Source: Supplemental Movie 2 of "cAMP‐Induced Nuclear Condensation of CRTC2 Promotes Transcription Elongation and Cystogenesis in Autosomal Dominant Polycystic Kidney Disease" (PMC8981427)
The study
The authors ask how CRTC2 behaves in cells when cAMP signalling is raised, whether its intrinsically disordered region (IDR) can phase separate, and what this means for gene transcription and kidney cysts.

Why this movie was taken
It is one of a pair of optoDroplet assays in living 293T cells, one with the wild-type CRTC2-IDR and one with a mutant. By its caption number this is the mutant, R>A, in which the conserved arginines of the IDR are replaced by alanine; the frames carry no label to confirm it. The IDR is fused to mCherry (red, shows where the fusion protein is) and to CRY2, a plant protein that self-associates under blue light. Cells were excited with a 488 nm laser, described as 6 s every 6 s, while mCherry was recorded on a confocal microscope (63x objective). Single panel, red channel only. No clock or scale bar is visible; total duration is not stated.

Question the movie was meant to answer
Does the distribution of the mutant fusion protein change during blue-light stimulation, and if so how and where?

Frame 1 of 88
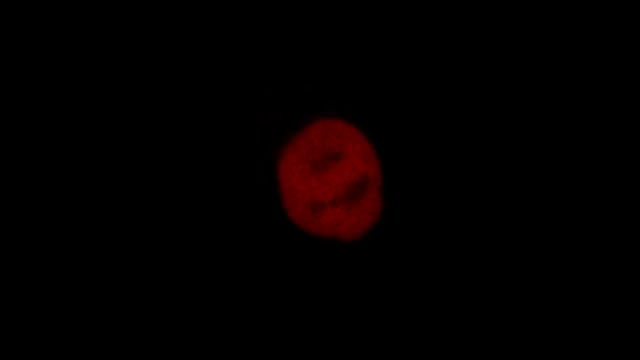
The fusion protein is dispersed through what is almost certainly a single 293T nucleus. mCherry fills a smooth oval with no bright puncta, and the few irregular areas it largely avoids are probably nucleoli, whose dense RNA-protein phase often excludes nucleoplasmic proteins. Almost no signal surrounds the oval, so little of the fusion appears to be cytoplasmic, although no DNA or membrane marker confirms this.

In other work, SIK kinases keep full-length CRTC2 phosphorylated and bound to 14-3-3 proteins in the cytoplasm. cAMP, through PKA, inhibits SIKs, so dephosphorylated CRTC2 enters the nucleus and coactivates CREB target genes. This construct carries only the disordered region, so its location need not report that pathway.

The experiment bypasses cAMP. Blue light makes CRY2 oligomerise, raising the local valency of the attached IDR. If IDRs attract one another strongly enough, clusters can nucleate and grow as the surrounding dilute pool is depleted. Arginines often supply such contacts, through cation-pi or charge interactions, so replacing them, presumably the mutant here, should raise the threshold for condensation. CRY2 can form some clusters by itself, so puncta alone would not prove IDR-driven phase separation. At this starting point, the protein is in a dispersed state, with no resolvable condensates.

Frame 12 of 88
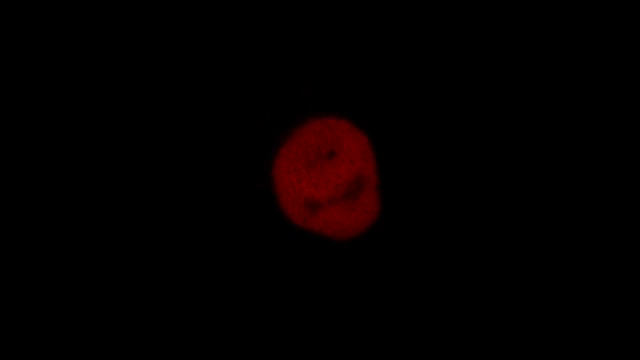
The fusion protein stays dispersed through the nucleoplasm over these first frames, with no distinct, lasting condensates. A few faint specks in the nucleoplasm at frame 12 barely exceed the frame-to-frame grain, so they cannot yet be called clusters. In other optoDroplet work, CRY2 responds to blue light within seconds. If stimulation is already under way here, small oligomers could be forming below the resolution limit without enough IDR attraction to grow. Equally, the dose may still be too low, and the onset of light is not marked.

The clearer change is in the nucleus itself. One of the presumed nucleoli shrinks in this optical section from an elongated area to a small spot, while the others persist and the nuclear edge beside the largest flattens and dents slightly. The nucleus has probably tilted or drifted in focus, changing the slice through it. Nucleolar remodelling or entry of the fusion is possible but less likely, since the remaining spot still excludes mCherry.

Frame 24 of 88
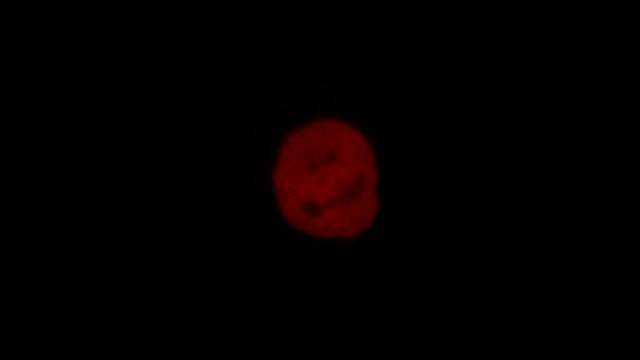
The fusion protein remains dispersed, and the nucleoplasmic pool shows no clear depletion, as it should if protein were collecting into condensates within this plane. The faint specks noted at frame 12 do not persist or grow, so they were probably noise or very short-lived fluctuations rather than nuclei of condensation. If blue light is on by now, any CRY2-driven oligomers are staying below resolution. That would fit weak attraction between arginine-less IDRs, but low expression or insufficient light would look the same without the wild-type comparison.

The presumed nucleoli continue to exclude mCherry. The one that had shrunk to a spot regains a faint elongated extension, while the largest becomes paler and another becomes darker and better defined. Such opposite changes, together with a slightly rounder nuclear outline, support a slow tilt or focus drift through stable nucleoli, and weaken the idea that the fusion is entering them.

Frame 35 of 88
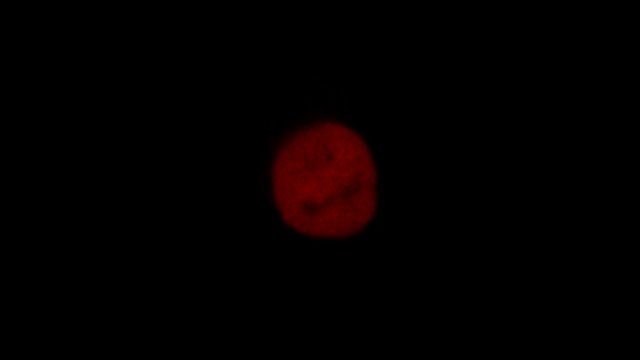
The fusion protein stays dispersed through a third stretch of recording, with no lasting bright clusters and no clear depletion of the nucleoplasmic pool. Its mottled texture largely changes from one new image to the next, as noise would (many frames simply repeat the one before), whereas condensates should persist and brighten. In the companion movie, presumably the wild-type IDR, two nuclei already have about 30 bright foci each at the matching frames, up from about ten, while the pool between them thins by about a tenth. If light and expression are comparable, the mutant should by now have had time to condense, so the absence of both slow growth and rapid onset favours weak IDR attraction. Neither condition is shown to match.

The nucleus keeps changing shape gradually: its upper flank flattens and blurs, and the small notch beside the largest presumed nucleolus smooths out. The upper nucleolus loses its faint extension again, leaving a spot, while a narrow mCherry-poor band more continuously links the two lower ones. These may be lobes of one nucleolus, entering the plane as the nucleus tilts or deforms; dense chromatin or a nuclear-envelope fold could also exclude the protein there. Actual nucleolar fusion is not needed to explain it, since a partial link was already present at frame 24.

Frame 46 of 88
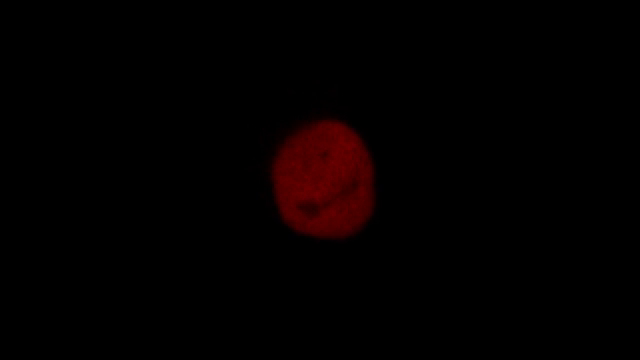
The fusion protein remains in its dispersed state halfway through the recording. A few faint specks at frame 46 cannot be followed back through the preceding frames, and the nucleoplasmic mCherry neither breaks into bright puncta nor visibly dims around them. If blue light has been pulsing, repeated CRY2 activation has not pushed this IDR across a visible condensation threshold. Bleaching also looks slight, so fading is unlikely to be hiding large clusters.

The nucleus tapers gradually toward its upper pole as the upper right flank straightens. The lower left presumed nucleolus occupies a broader area, while the mCherry-poor band beside it persists with varying contrast and the small upper spot shifts slightly with the surrounding nucleus. That persistence makes a real nuclear structure more likely than noise, perhaps nucleolar lobes or an envelope fold. Slow nuclear deformation or tilt can explain the changes, without the fusion protein redistributing; its continued exclusion argues against strong partitioning into nucleoli.

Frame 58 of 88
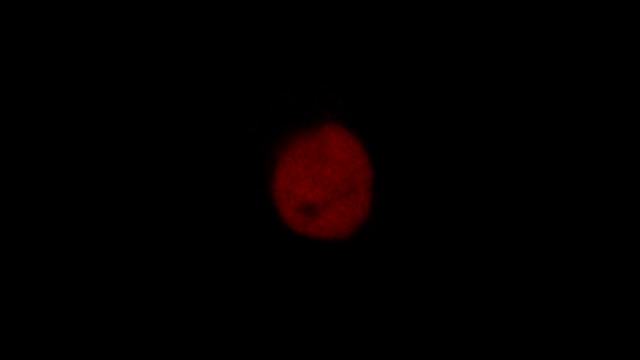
The fusion protein remains dispersed, with no speck persisting or brightening into a condensate and no clear loss from the surrounding nucleoplasm. This adds duration to the negative result rather than a new kind of evidence.

The nuclear section changes more. The small upper presumed nucleolus fades within the first few frames and is no longer distinct by frame 52, and the mCherry-poor band then pales to a faint trace. Meanwhile the upper left flank recedes and blurs, leaving a narrower upper pole. Together these suggest that the nucleus is tilting, deforming or shifting axially, so the optical plane leaves these structures and grazes a sloping nuclear surface. Fusion entry into nucleoli, or nucleolar disassembly, could also erase the contrast, but the lower left nucleolus still excludes mCherry, though its border softens, so neither is needed. Because the plane is probably moving, clusters elsewhere in the nucleus cannot be ruled out, although widespread condensation should still appear in this section.

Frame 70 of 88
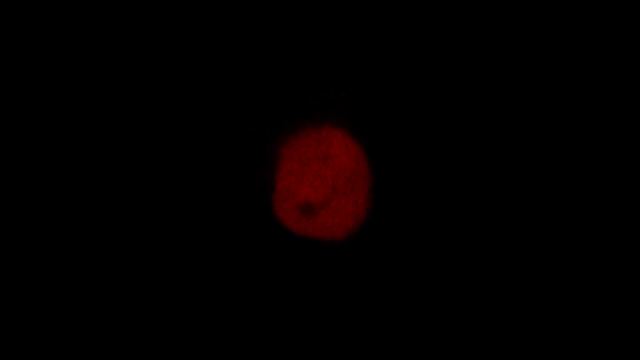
The fusion protein is still dispersed late in the recording, with no speck that persists and brightens and no thinning of the nucleoplasmic pool. Any CRY2 oligomers formed under blue light remain below resolution here.

The nucleus partly reverses its earlier change of shape. Its upper left flank fills out again, so the narrow upper pole broadens, while the left side straightens; the section through it nevertheless stays about a tenth smaller than at frame 1. The mCherry-poor band changes in opposite ways along its length: its inner end firms into a short arm on the lower left presumed nucleolus by about frame 63, while its outer end, once the largest mCherry-poor area, pales until it is barely distinct by frame 70. A faint mCherry-poor spot also recurs in the upper nucleus from about frame 66, perhaps the one lost earlier, though its contrast is barely above the grain. Because the lower left body remains as strongly mCherry-poor as before, a general loss of nucleolar exclusion is unlikely; a nucleus rocking or deforming through the optical plane explains the unequal changes better. Dissolution of, or entry into, the right-hand structure alone is not excluded. The main body also becomes more compact and round. That could be real surface-tension-driven relaxation of a liquid-like nucleolus, but its outline varies as much between single images earlier on, so a different slice through a lobed body is more likely.

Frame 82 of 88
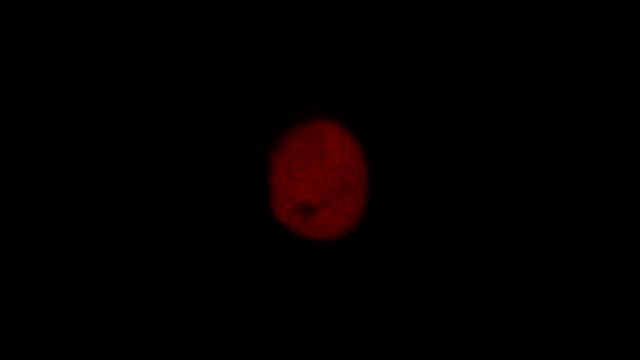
The fusion protein is still dispersed near the end of the recording. Its mottling is largely redrawn in each new image, no speck persists and brightens, and the nucleoplasmic pool keeps about the same mCherry level, so any CRY2 oligomers in this plane remain below resolution.

The nucleus continues to rock or deform. Its upper pole extends slightly while the lower edge and the main presumed nucleolus barely move, so the whole cell is not simply drifting, and the section widens again by a few per cent. The upper left flank is full until about frame 76, then recedes and slopes again, much as it did before frame 58. Cytoskeletal forces on the nucleus could do this, but a tilt through the optical plane would look similar.

The right-hand mCherry-poor area is at its faintest around frames 72–76, then comes back as a diffuse patch from frame 78 and is still there at frame 82. Its return weakens the idea that this structure dissolved or filled with the fusion, and supports an object passing out of and back into the plane. The arm between it and the lower left nucleolus pales to a faint patch by frame 82. The nucleolus itself widens sideways again, which also favours changing slices through a lobed body over surface-tension-driven rounding. Its core still excludes mCherry, so the fusion has not visibly entered it.

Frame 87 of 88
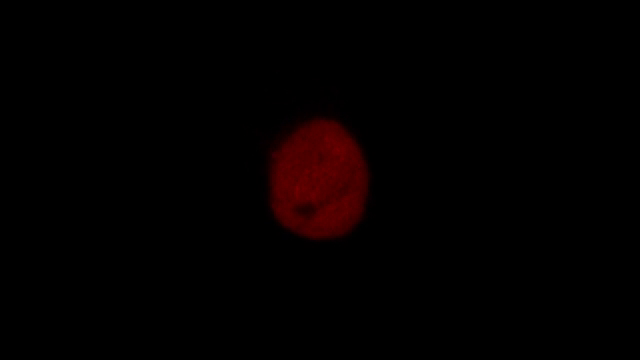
The fusion protein ends the recording as it began, dispersed through the nucleoplasm. A short brighter streak above the main presumed nucleolus is absent before frame 87 and appears only in this last new image, so its persistence cannot be judged and it cannot be called a condensate; the surrounding mCherry pool shows no added depletion. Across the movie the pool dims gradually by about 8%, as slight bleaching or a changing section would produce.

In the companion movie, presumably the wild-type IDR, two nuclei go from about ten foci each to about 50 while the pool between them falls by about 30%. That contrast fits arginines supplying contacts needed for condensation. It is not yet proof: a dimmer nucleus in the companion also stays free of foci, so expression level matters, and matched expression and light dose are still needed.

The nucleus still moves through the optical plane: its upper left flank slopes more steeply, and the mCherry-poor arm returns, reaching at frame 87 toward a pale patch on the right. The upper mCherry-poor spot is clearer in one image, repeated as frames 84–86, then narrows. These recurrences support persistent nuclear structures, perhaps nucleolar lobes or an envelope fold, being sliced differently, rather than the fusion entering and leaving them.

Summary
The fusion protein couples the CRTC2 disordered region to light-controlled self-association. Blue light makes CRY2 oligomerise, bringing many IDRs together; if these attract strongly enough, clusters should nucleate, grow and deplete the surrounding pool. No clock is visible, so times are frame numbers; many frames repeat, leaving about 50 distinct images.

At frame 1 mCherry is dispersed through what is almost certainly one 293T nucleus, largely excluded from presumed nucleoli. It remains dispersed through frame 87. Faint specks at frames 12 and 46 do not persist as growing bodies, and a streak at frame 87 comes too late to follow. The pool dims by only about 8%, probably through slight bleaching or a changing section.

The nucleus itself changes. Its section shrinks by about a tenth by frame 58 and partly recovers after frame 70. The upper nucleolus shrinks to a spot by frame 12, is lost by frame 52 and faintly recurs from about frame 66. The largest mCherry-poor area, on the right, pales to a band, nearly vanishes by frames 70–76, then partly returns from frame 78. The lower left one does the opposite: it roughly doubles in area by frame 24 and still excludes mCherry at the end. Such opposite changes fit nuclear tilt, deformation or focus drift.

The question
The mutant fusion shows no visible condensation in this plane: it stays diffuse in the nucleoplasm, as frames 1, 24, 46, 70 and 87 show. The only regional change is altered exclusion at presumed nucleoli, weaker in two and stronger in one, which more likely reflects a moving optical section than redistribution.

The companion movie, presumably the wild-type IDR, shows what a positive result looks like. Two nuclei have about ten foci each at the start and about 50 at the end, as the pool between them falls by about 30%. In other cells CRY2–mCherry alone stayed diffuse over 90 s of blue light (PMC8597291), so the mutant behaves like a fusion without a condensing partner.

The movie answers the descriptive question fairly clearly for this plane, but only partly overall. It shows one nucleus, without a marked light onset, and cannot reveal small oligomers or exclude clusters elsewhere. A third, dimmer nucleus in the companion also forms no foci, which shows that expression could matter, and brightness cannot be compared safely between movies. The pair fits arginines being needed for condensation; proof needs confirmation of the mutant and matched expression and light dose.

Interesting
1. The fusion is strongly nuclear, with almost no signal outside, whereas the companion cells show cytoplasmic mCherry at about a tenth of the nuclear level. Losing arginines could weaken 14-3-3 retention: in CRTC1 and CRTC3, arginine-to-alanine changes beside one SIK site reduced 14-3-3 binding (PMC5325614). A nuclear import signal in the construct or different display settings could also explain it. Confidence is moderate to high for location, low for cause. Deletions, CRY2-mCherry alone and a DNA stain would test this.

2. Nucleoli exclude the mutant, while the companion nuclei show only small, faint mCherry-poor areas at their first frame. Arginine-rich motifs occur in nucleolar localisation signals and bind NPM1 (PMC4786410), so the R>A change could contribute, although many nuclear proteins are excluded anyway and the sections may differ. Confidence is moderate for exclusion, low for an arginine effect. Compare both IDRs, using a nucleolar marker such as fibrillarin or NPM1.

3. The upper and right mCherry-poor areas never regain their frame 1 contrast, despite partial recoveries. A sectioning change is most likely, since the lower left one deepens meanwhile, but repeated 488 nm exposure might stress nucleoli, and the right-hand area, which first points to a notch in the nuclear edge, could be an envelope fold. Confidence is low. Z-stacks with nucleolar and envelope markers, with and without blue light, would separate these possibilities.

